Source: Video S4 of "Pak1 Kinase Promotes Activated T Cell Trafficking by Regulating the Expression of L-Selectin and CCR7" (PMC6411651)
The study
The authors delete Pak1 in mouse T cells and compare how wild-type (WT) and Pak1(T)-/- T cells travel to and within lymphoid organs after transfer into C57BL/6 host mice.

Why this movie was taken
It is part of the live description of transferred cells in the lymph node. CD4+ T cells were activated in culture (blasts), dye-labelled and injected intravenously; the surgically exposed inguinal lymph node of the anaesthetised host was filmed by two-photon microscopy (25x objective). The caption says 1 h after injection; a related figure legend says 2 h. Opening card: WT T cells green (CMFDA), Pak1(T)-/- T cells red (CMTPX), high endothelial venules (HEVs, the vessels through which lymphocytes enter the node) cyan, stained with anti-PNAd antibody. The dyes mark whole cells and do not report activity. Single panel; scale bar 50 µm; clock in min:s, reading 18:04 in the last frame. The frame interval is not stated.

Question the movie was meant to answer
How do WT and Pak1-deficient T cells move in the lymph node parenchyma, and do the two populations differ in their behaviour?

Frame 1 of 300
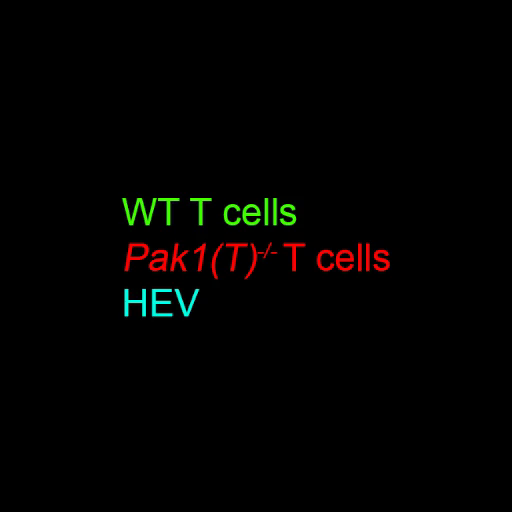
Activated CD4+ T cells enter a lymph node from the blood by crossing high endothelial venules. In general, L-selectin on the T cell catches PNAd, the sugar-bearing address molecule stained here, so the cell rolls; CCL21 signalling through CCR7 then switches on LFA-1, which grips ICAM-1, and the cell arrests, crawls and squeezes through the wall. Once in the parenchyma, T cells typically crawl like amoebae at around 10 µm/min over the fibroblastic reticular network, pushing actin forward at the front and contracting myosin at the rear, stopping and turning as they scan dendritic cells.

Pak1 is a kinase activated by Rac and Cdc42, which help organise that front, and it acts on actin, myosin and adhesion. Its loss could therefore alter speed, turning, shape or time spent near vessels. Because WT and Pak1(T)-/- blasts share one host node, they meet the same chemokines and stroma, so a consistent difference would probably lie in the T cells themselves, provided the two dyes affect them equally. CMFDA and CMTPX report identity and position, not signalling.

This opening frame is only the key to the labels; it shows no tissue, so neither population's position nor movement can be judged yet.

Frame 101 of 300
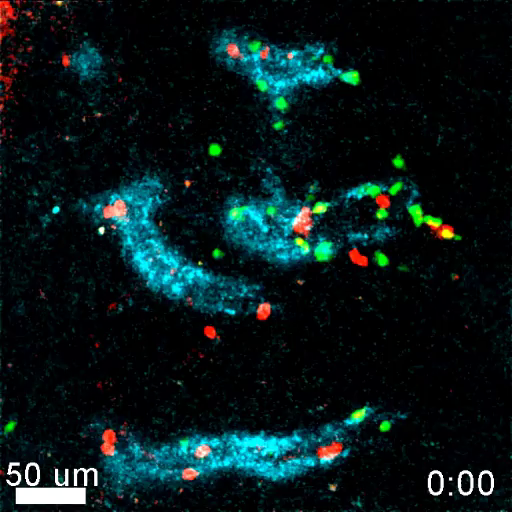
T cells of both genotypes have reached the lymph node and are still concentrated at their entry sites. Most WT and Pak1(T)-/- blasts, each roughly 10 µm across, lie over or within a few cell widths of the PNAd-positive HEVs, and only a few lie clearly out in the parenchyma between vessels. This fits recent arrival: the cells have probably arrested on the HEV wall, are crossing it, or are lingering just outside it. A flattened view cannot separate these states, because a cell overlapping PNAd could be in the lumen, in the wall, or above or below the vessel.

Pak1 is therefore not strictly required for blasts to reach HEVs. Both genotypes already lie on the upper and central HEVs, where WT cells are the majority, while Pak1-deficient cells predominate on the curved and lowest ones; with about 27 WT and 20 Pak1-deficient cells in view this could be chance. Rounded and elongated cells occur in both groups. The clock reads 0:00, so speed and turning cannot be compared yet.

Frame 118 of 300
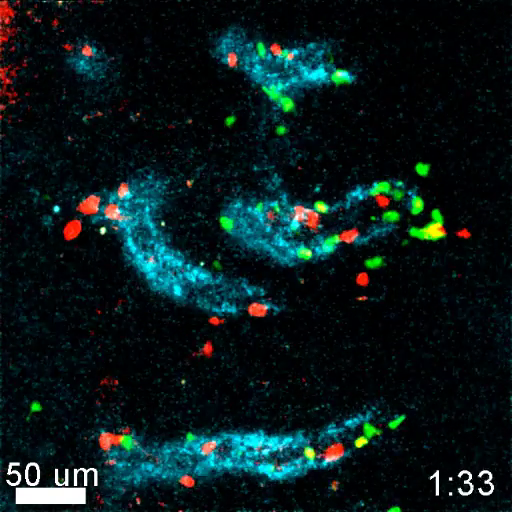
Two modes of T cell behaviour now separate: HEV-associated cells mostly hold position, while cells outside crawl. In 93 s, WT cells between the upper and central vessels and near the lower left margin each advanced about 20-25 µm, roughly 15 µm/min. Two Pak1-deficient cells below the central and curved HEVs covered about 12-16 µm, or 8-10 µm/min. Pak1 is therefore not essential for crawling; a handful of flattened tracks cannot establish a speed difference.

Delivery from blood probably continues in both genotypes. By 0:16 a Pak1-deficient cell appeared on the central HEV's lower limb and stayed, and by 1:00 a WT cell appeared at the lowest HEV's left end; both fit integrin-mediated arrest from flow. Pak1-deficient cells appeared up to about 30 µm beyond the curved HEV's upper end between 1:16 and 1:33, too abruptly for crawling, so they probably came by flow or from another depth.

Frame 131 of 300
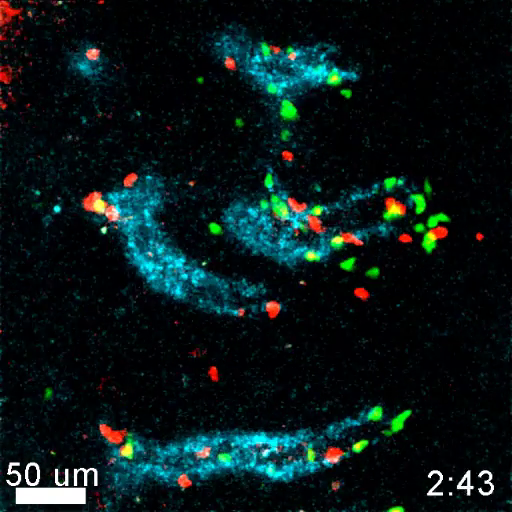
T cells keep dispersing from the HEVs, and crawling speeds now overlap between genotypes. A Pak1-deficient cell beneath the curved HEV advanced about 18 µm in 70 s (roughly 15 µm/min), and another travelled a similar distance along that vessel's lower border; the WT cell near the lower left margin covered about 13 µm. This weakens the earlier hint that WT cells were faster.

A WT cell on the central HEV's left edge moved steadily outward about 10 µm and now lies just beyond the PNAd signal, fitting exit into the parenchyma. Below that vessel, two touching WT cells drew about 20 µm apart, probably by crawling in different directions rather than dividing.

Two WT cells appeared at the central HEV's upper side between 2:32 and 2:43, probably delivered by flow. Conversely, the outermost Pak1-deficient cell beyond the curved HEV vanished by 1:43, so it probably detached into flow or left the imaged depth.

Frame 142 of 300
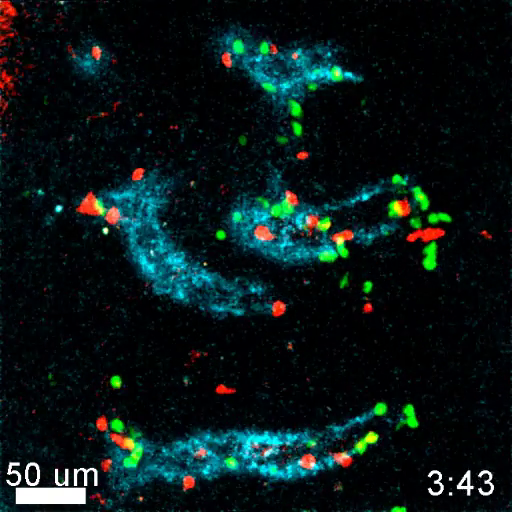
Blood-borne T cells are still sampling the node, and many visits do not end in arrest. Up to three WT profiles appeared by the lowest HEV's left end at 2:54 and were gone by 3:05 (possibly one moving cell caught at several depths). A Pak1-deficient cell came and went similarly around 3:16, between the curved and lowest HEVs. Both probably passed through vessels with little PNAd. By contrast, a WT cell that appeared on the upper HEV by 3:32 stayed, fitting firm adhesion. Another WT cell appeared abruptly at 3:22 and stayed, but about 25 µm beyond the lowest HEV's left end and clear of its PNAd, so it probably entered from another depth or lodged in a PNAd-poor vessel. The WT cell that had been crawling near the lower left margin meanwhile faded, probably leaving the imaged depth.

One WT cell crept steadily about 12 µm along the central HEV's lower border, consistent with crawling on the wall. Below it, two WT cells and one Pak1-deficient cell moved away at a similar 11-13 µm/min. The isolated Pak1-deficient cell between the lower HEVs covered about 14 µm, then elongated sideways, probably extending a new front. Pak1-deficient cells can therefore still repolarise, and no speed difference is evident here.

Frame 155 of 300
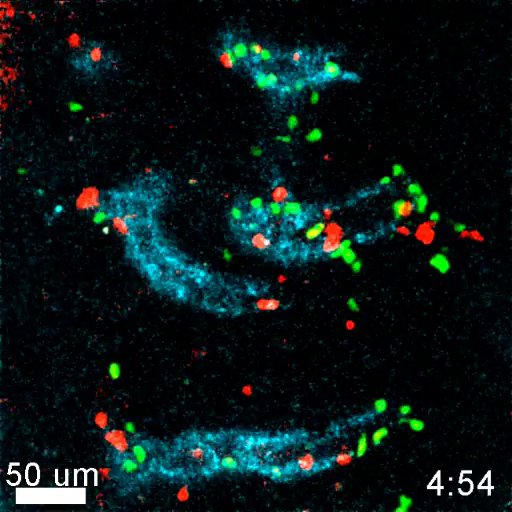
T cells keep spreading into the parenchyma while new ones lodge at the HEVs, and crawling still looks alike in the two genotypes. In 71 s, the isolated Pak1-deficient cell between the lower HEVs moved about 16 µm in the direction it had elongated, so that shape change was a real turn. Others below and above the central HEV each covered about 17 µm, as did a WT cell nearby. Among other WT cells, the one that appeared beyond the lowest HEV's left end at 3:22 crawled only about 8 µm away from it, while one below the small upper-left vessel covered about 20 µm.

The WT cell that had left the central HEV's left edge travelled another 15 µm away, supporting true exit. WT cells on that vessel's lower border slid along it and outward, probably exiting too. A Pak1-deficient cell elongated along the curved HEV's end, fitting crawling on the wall.

By 3:54 a Pak1-deficient cell appeared beside the small vessel and stayed, suggesting firm arrest. A burst of WT profiles on the upper HEV at 3:54 had largely gone by 4:05, yet a few more WT cells lay on that vessel by 4:54 than at the start. Another Pak1-deficient cell appeared in the central HEV at 4:49, too recently to call arrested.

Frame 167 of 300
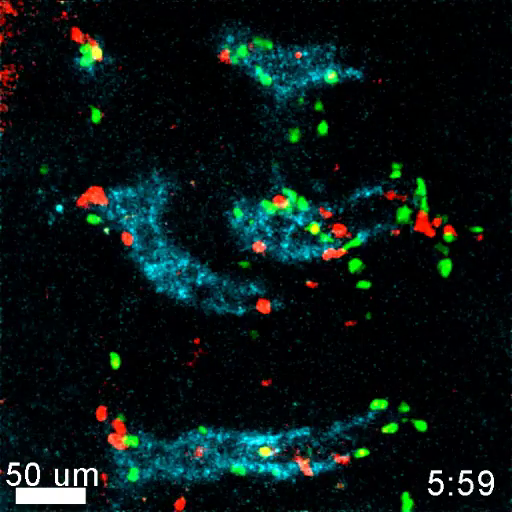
T cells keep arriving, crawling and occasionally stalling, with overlapping behaviour in the two genotypes. In 65 s, the Pak1-deficient cell below the central HEV advanced steadily about 20 µm, and the isolated one between the lower HEVs about 15 µm. WT cells ranged from 7-9 µm between the upper and central vessels to about 16 µm below the small vessel. Another Pak1-deficient cell below the central HEV stretched out but barely moved, so variation within a genotype is large.

Two WT cells left the central HEV's lower border, each moving about 14 µm outward, while a third stayed elongated along it, probably still on the wall.

WT cells appeared at the small vessel by 5:16 and stayed, and a Pak1-deficient cell did likewise near the central HEV's upper limb from 5:27; both fit arrest from flow.

The Pak1-deficient cell at the curved HEV's end rounded up almost in place, so its earlier elongation was probably probing or flattening rather than sustained crawling.

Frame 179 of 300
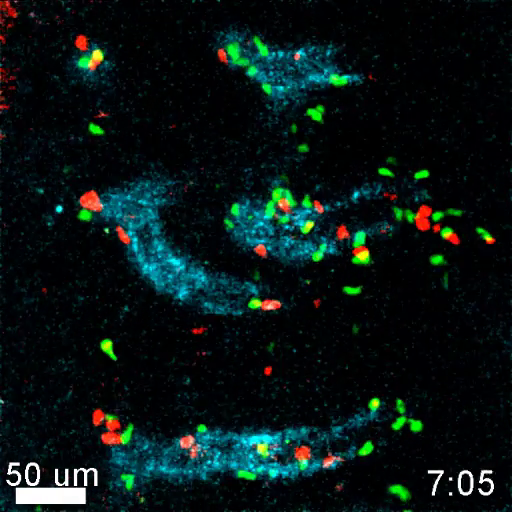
T cells of both genotypes keep alternating crawling with pauses. In 66 s, a Pak1-deficient cell slid about 19 µm along and off the central HEV's lower border, then by 6:43 stopped between two WT cells. They may touch, although overlap in depth cannot be excluded. One of these WT cells, which had just left the vessel, stayed almost in place, so exit need not lead straight into sustained migration.

Another Pak1-deficient cell below that vessel covered about 14 µm. The WT cell below the small vessel and the one beyond the lowest HEV's left end covered 10-11 µm; the latter now has a broad front and narrow tail, probably a contractile uropod. Pak1-deficient cells between the lower HEVs managed only about 9 µm, so ranges still overlap.

A Pak1-deficient cell brightened within the left part of the lowest HEV by 6:10 and stayed, fitting arrest. Extra WT signal at the upper HEV at 6:43 was gone by 6:54. At the curved HEV's lower end the resident Pak1-deficient cell stretched again, consistent with repeated probing. A WT cell appeared over it at 6:59 and 5 s later lay about 11 µm away beside it, a jump far too fast for crawling; it fits rolling, but is too recent to call arrest.

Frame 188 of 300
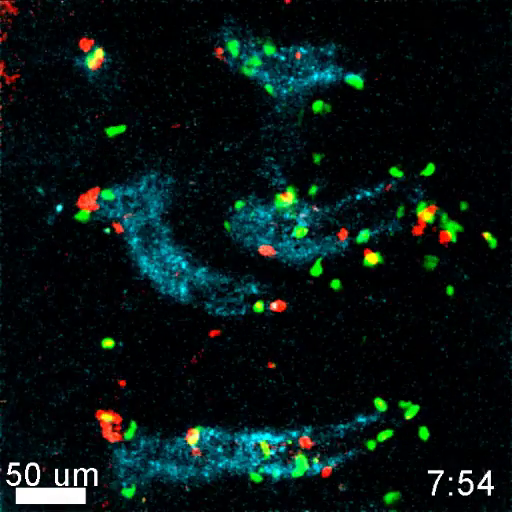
T cells of both genotypes keep switching between crawling and pausing, so differences within each genotype still exceed any visible difference between them. In 49 s, the WT cell below the small vessel elongated and covered about 14 µm (17 µm/min). The WT cell beyond the lowest HEV's left end pulled in its narrow tail by 7:16 and rounded up almost in place, fitting uropod retraction followed by a pause. Of the Pak1-deficient cells between the lower HEVs, one advanced about 12 µm and the other about 5 µm.

A WT cell moved about 11 µm off the central HEV's lower border, its narrow end trailing toward the vessel, probably completing exit. The Pak1-deficient cell that had stopped between two WT cells shifted about 8 µm outward with one of them while the other stayed at the vessel; this makes contact likelier, though still unproven. At the curved HEV's end, the WT cell that had jumped into place has not moved since 7:05, so its arrival fits rolling followed by firm arrest.

The Pak1-deficient cell on the central HEV's upper limb faded gradually by 7:54, suggesting movement in depth rather than sudden detachment.

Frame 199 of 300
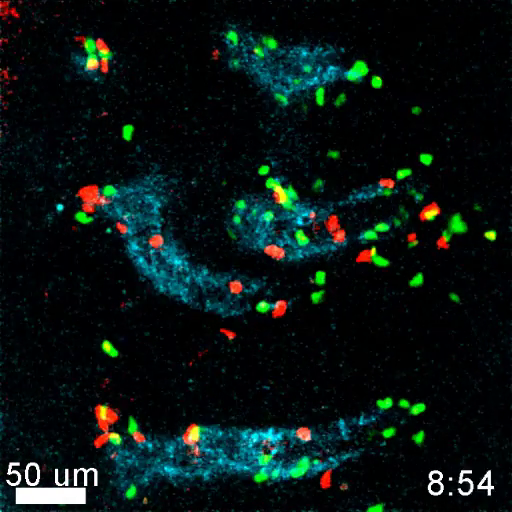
Blood-borne T cells arrive in a burst and several lodge, while cells outside the vessels keep crawling. Pak1-deficient cells appeared on the lowest HEV's left end by 8:05 and within the curved HEV by 8:32 and 8:43, then stayed, as did a WT cell on the central HEV's lower limb from 8:05; all fit integrin-mediated arrest. Pak1-deficient signal at the central HEV's upper side at 8:43 was largely gone by 8:54, so it probably rolled or flowed on.

The Pak1-deficient cell on that HEV's upper limb brightened again, supporting movement in depth over detachment.

Below the central HEV, two WT cells covered about 15 µm in 60 s and another about 9 µm; a Pak1-deficient cell between the lower HEVs covered about 10 µm. The mixed-genotype pair below the central vessel shifted from overlapping to side by side, still adjacent after two minutes. Contact remains possible, but its function is unknown.

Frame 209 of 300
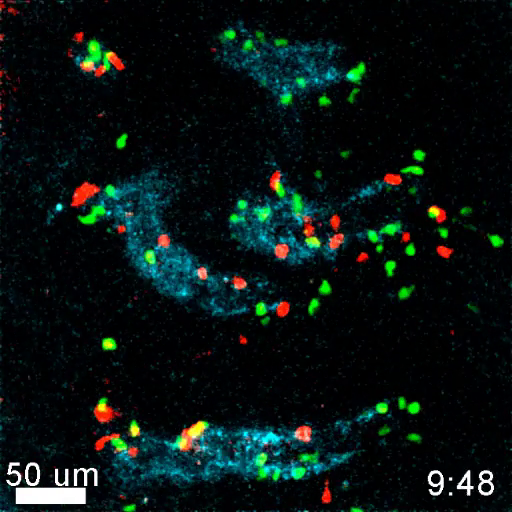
T cells of both genotypes continue to lodge in the HEVs, while cells outside keep crawling away. A Pak1-deficient cell appeared in the curved HEV by 9:10 and a WT cell by 9:21; both stayed, fitting arrest from flow. By contrast, an extra Pak1-deficient cell near that vessel's lower end at 9:05, and a burst of Pak1-deficient signal at the lowest HEV's left end at 9:21, were soon gone, probably cells that rolled or flowed on.

Below the lowest HEV, a Pak1-deficient cell advanced about 11 µm with a thin tail trailing toward the vessel. This fits a contractile uropod, so Pak1 is probably not needed to form one. The Pak1-deficient cell between the lower HEVs covered about 10 µm and another moved about 14 µm along the small vessel's outer side, against 13 µm for a WT cell below the central HEV. The WT cell beyond the lowest HEV's left end moved only about 3 µm and has stayed near one spot since 7:16, so WT cells too can stall for minutes.

The mixed-genotype pair separated: its WT member moved about 9 µm away while its partner stayed, so any contact was temporary.

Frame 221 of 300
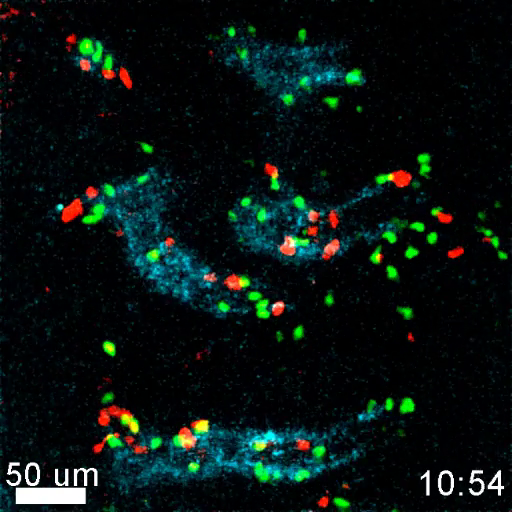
WT T cells lodge in a cluster at the lower end of the curved HEV. They appear from 9:59, form a short chain by 10:21 and remain at 10:54, so this fits several integrin-mediated arrests in quick succession. Pak1-deficient signal in the same stretch enlarged by 9:59 and stayed, probably as another cell lodged there. A WT cell likewise settled against the Pak1-deficient cell on the central HEV's upper limb from 10:21. More Pak1-deficient cells at the lowest HEV's left end at 10:54 are too recent to call arrested.

Crawling is stop-and-go. The WT cell below the small vessel barely moved until 10:21, then elongated and covered about 15 µm in 33 s. Below the central HEV, WT cells ranged from about 9 to 21 µm in 66 s. A Pak1-deficient cell left the small vessel by about 14 µm, within the WT range.

Beside the central HEV's lower limb, a WT and a Pak1-deficient cell converged by 10:21 and stayed together, possibly touching.

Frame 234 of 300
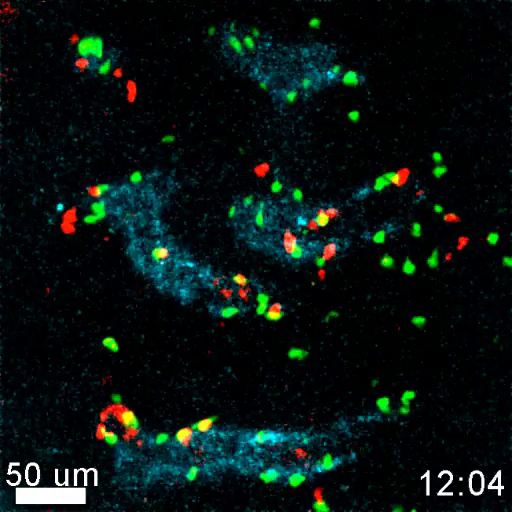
T cells keep leaving the HEVs while others accumulate there. From 11:15, a narrow Pak1-deficient profile extended from the central HEV's lower border; it separated from the brighter cell there and reached about 9 µm further out by 12:04. At about 8 by 5 µm it is well under half a cell, and the main cell stayed on the vessel, so it is as likely a detached process or fragment as the visible part of a cell squeezing out.

Pak1-deficient cells at the lowest HEV's left end have stayed since 10:54, fitting arrest. With WT cells they form a ring around an unlabelled centre, perhaps lining a PNAd-poor vessel. The WT cluster at the curved HEV's end also persists, supporting firm arrest, but the nearby Pak1-deficient signal broke into small spots by 11:53; that cell may have changed depth, detached or fragmented. A WT cell appeared on the central HEV's upper limb at 11:37, overlapping Pak1-deficient cells there, and stayed.

Several WT cells crawled 12-19 µm in 70 s, though one moved only about 3 µm. The few trackable Pak1-deficient cells covered about 5-11 µm, too few to establish slower migration.

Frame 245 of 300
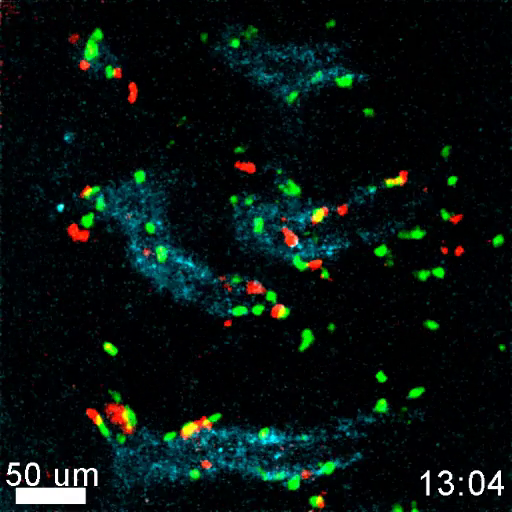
T cells of both genotypes keep working along and out of the HEVs, and this minute weakens the earlier hint of slower Pak1-deficient crawling. A Pak1-deficient cell slid steadily about 15 µm from the central HEV's lower limb to its border, ending flattened beside a WT cell that had crept there too; it is probably exiting. Above that vessel, another elongated and moved about 11 µm. WT cells beyond it covered about 9-12 µm, while some elsewhere barely moved.

At the lowest HEV's left end, the mixed ring closed into a compact cluster, with an elongated WT/Pak1-deficient pair separating on its outer side. The lining cells have probably shifted along or through the wall.

The small detached Pak1-deficient profile below the central HEV advanced no further; it dwindled while overlapping a small WT profile that slid outward, so it does not behave like a crawling cell and shows no exit. The Pak1-deficient spots in the curved HEV were replaced by a compact cell from 12:26, so a change in depth or a new arrival is likelier than fragmentation.

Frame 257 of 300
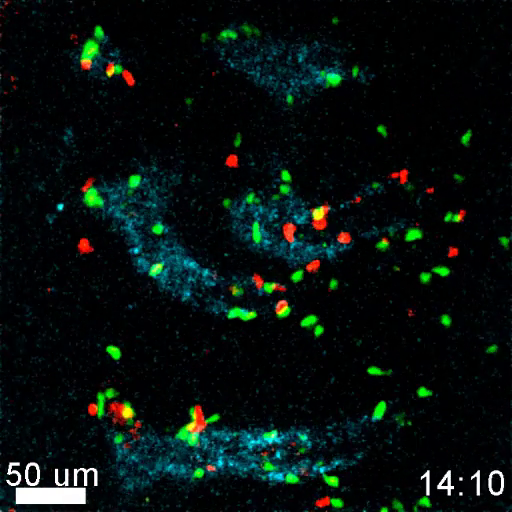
T cells continue to move out from and between HEVs, with Pak1-deficient cells still turning and reshaping. On the lowest HEV's upper border, a Pak1-deficient profile lying along the vessel swung outward by 13:59, so that cell is probably pushing off the wall. Another, near the small vessel, moved about 10 µm back toward it, so leaving is not necessarily one-way.

At the central HEV's lower border, the WT cell moved about 10 µm outward while its Pak1-deficient neighbour stayed, so that neighbour's exit remains unconfirmed. A Pak1-deficient cell lodged on the upper limb from 13:59, fitting arrest, but extra WT signal on the upper side at 13:37 was gone by 13:48, probably cells passing in flow.

Two outlying WT cells covered 17-18 µm in 66 s (about 16 µm/min); a Pak1-deficient cell above the central HEV covered about 11 µm and rounded up. Others of both genotypes barely moved, so these few tracks do not establish slower Pak1-deficient migration.

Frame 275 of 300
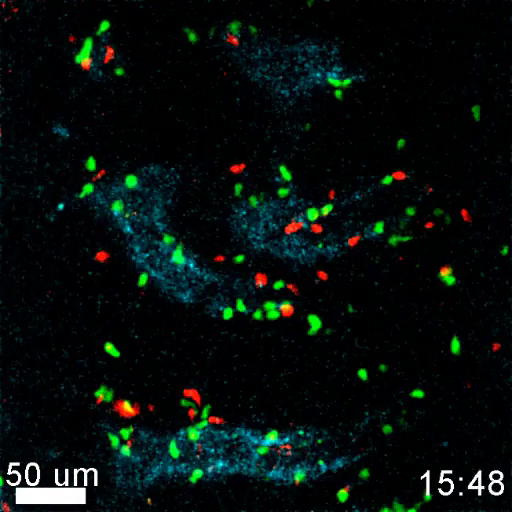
T cells of both genotypes are leaving HEVs, and Pak1-deficient exit is now better supported. On the lowest HEV's upper border, the mixed cluster loosened: the Pak1-deficient cell that had swung outward carried its broad front about 11 µm further out, then its narrow rear gave way as WT and other Pak1-deficient profiles spread along the border. This fits actin-driven protrusion followed by rear release, so Pak1 is probably dispensable for both.

A WT cell slid off the central HEV and travelled about 23 µm in 98 s (14 µm/min), and another moved about 24 µm off the curved HEV's upper end; a third crept about 12 µm across the curved HEV and now lies just outside its PNAd. The isolated Pak1-deficient cell beside that vessel crawled about 14 µm back toward it, and the one that had left the small vessel probably returned about 22 µm onto it, so the tracks still give no clear genotype difference.

Pak1-deficient and WT cells lodged in the upper and curved HEVs, respectively, by 14:42, fitting arrest of both genotypes from flow.

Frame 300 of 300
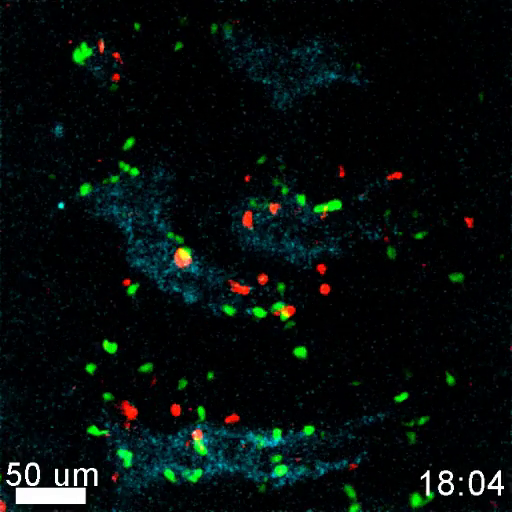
T cells of both genotypes remain divided between HEV-associated cells and crawlers as the movie ends. In 136 s, a WT cell moved about 24 µm outward from the lowest HEV's mixed cluster, and another below the curved HEV's end covered about 21 µm. The isolated Pak1-deficient cell crawled steadily about 25 µm (11 µm/min) along the curved HEV's edge to a WT cell. The Pak1-deficient cell that had pushed off the lowest HEV turned partly back and rounded up, so its departure was not sustained migration. By contrast, the WT cell parked beyond that vessel's left end has stayed within about 6 µm since 7:05, perhaps held by a dendritic cell.

Pak1-deficient cells appeared in the central HEV by 16:09 and the curved HEV by 17:20 and stayed, fitting arrest. WT cells at the upper HEV's far end dimmed along with that vessel's PNAd, so loss of focal depth or bleaching explains this better than detachment.

Overall, Pak1 is not essential for HEV adhesion, crawling or turning. Median speed on PNAd was about 4 µm/min in both genotypes, and away from vessels 6.2 (60 WT tracks) against 5.3 µm/min (29 Pak1-deficient), with wide overlap. What did diverge was number: WT cells in view rose from about 27 to 50 before dimming to about 42, while Pak1-deficient cells stayed near 18-25.

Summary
Activated T cells leave the blood at PNAd-positive HEVs, arrest, cross the wall and crawl into the parenchyma. In general, L-selectin, CCR7 and LFA-1 drive capture and arrest, while actin protrusion and myosin contraction drive crawling; the dyes show only the cells.

At 0:00 most WT and Pak1-deficient blasts lay on or near HEVs. Within 93 s some of those outside were crawling at 8-15 µm/min, but pauses and turns pulled the typical 1-min speed away from vessels down to 5-6 µm/min, and to about 4 µm/min on PNAd. New cells kept appearing abruptly at vessels. Some vanished within one or two time points (2:54-3:05), probably carried by flow; others stayed, as in the bursts near 8:05-8:43 and 9:59-10:54, fitting firm arrest. At 6:59-7:05 one WT cell jumped about 11 µm along the curved HEV and then held, fitting rolling followed by arrest. WT cells moved off the central HEV from about 2:30, and Pak1-deficient cells from about 6:30. By 12:04 a mixed-genotype ring had formed at the lowest HEV's left end; it then compacted and loosened. WT cells in view rose from about 27 at 0:00 to about 50 by 14:00-16:30, while Pak1-deficient cells stayed near 18-25. At 18:04 both genotypes were still divided between vessels and parenchyma.

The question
The movie answers partly. It shows how the cells move: both genotypes alternate stop-and-go crawling with pauses, turn, change shape and linger at HEVs (frames 101-300). Pak1-deficient cells turned and advanced (142-155), trailed a narrow tail (209) and moved off HEVs (179, 275), so Pak1 is not essential for these behaviours. No speed difference is detectable: on PNAd both genotypes move at about 4.0 µm/min (59 WT and 26 Pak1-deficient tracks), and more than 10 µm away WT cells reach a median of 6.2 and Pak1-deficient cells 5.3 µm/min (60 and 29 tracks, p = 0.25), with broadly overlapping ranges. The clearest difference is accumulation: WT cells nearly doubled in view and Pak1-deficient cells did not. Pak1 loss could reduce lasting capture or entry, but the movie cannot show which step. One field, flattened depth, fading signal and unswapped dyes mean a modest speed difference could be missed and the count difference needs repeating.

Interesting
1. T cells of both genotypes repeatedly gathered at the lowest HEV's left end (3:43, 7:54, 12:04). This could be a preferred crossing site: in popliteal nodes T cells share transmigration hot spots, and crawl between endothelium and reticular cells before exiting, often where dendritic cells cover the wall (PMC9715433). It could also be a vessel turning in depth. Confidence: moderate for clustering, low for cause. Test: label the lumen, reticular cells and dendritic cells, map crossings in 3D, and block LFA-1 or CCR7.

2. WT cells accumulated and Pak1-deficient cells did not; between the lower HEVs WT rose from none to about eight and Pak1-deficient cells from about one to three. Weaker capture, slower exit or faster return to blood after Pak1 loss would each do this, but unequal input, depth drift or cells hidden by overlap could contribute. Confidence: moderate for the difference in this field, low for cause. Test: count arrivals and exits in 3D against the injected ratio in several nodes, with dyes swapped.

3. Some Pak1-deficient cells turned back toward HEVs after moving away (13:59-15:48, 16:00-18:04), and one WT cell stayed within about 6 µm for the last 11 min. Perivascular cells or chemokine might hold T cells there, or this may be random walking and pausing. Confidence: moderate for the movement, low for attraction. Test: compare turning angles and stop times with distance from HEVs in both genotypes, with dendritic cells labelled.

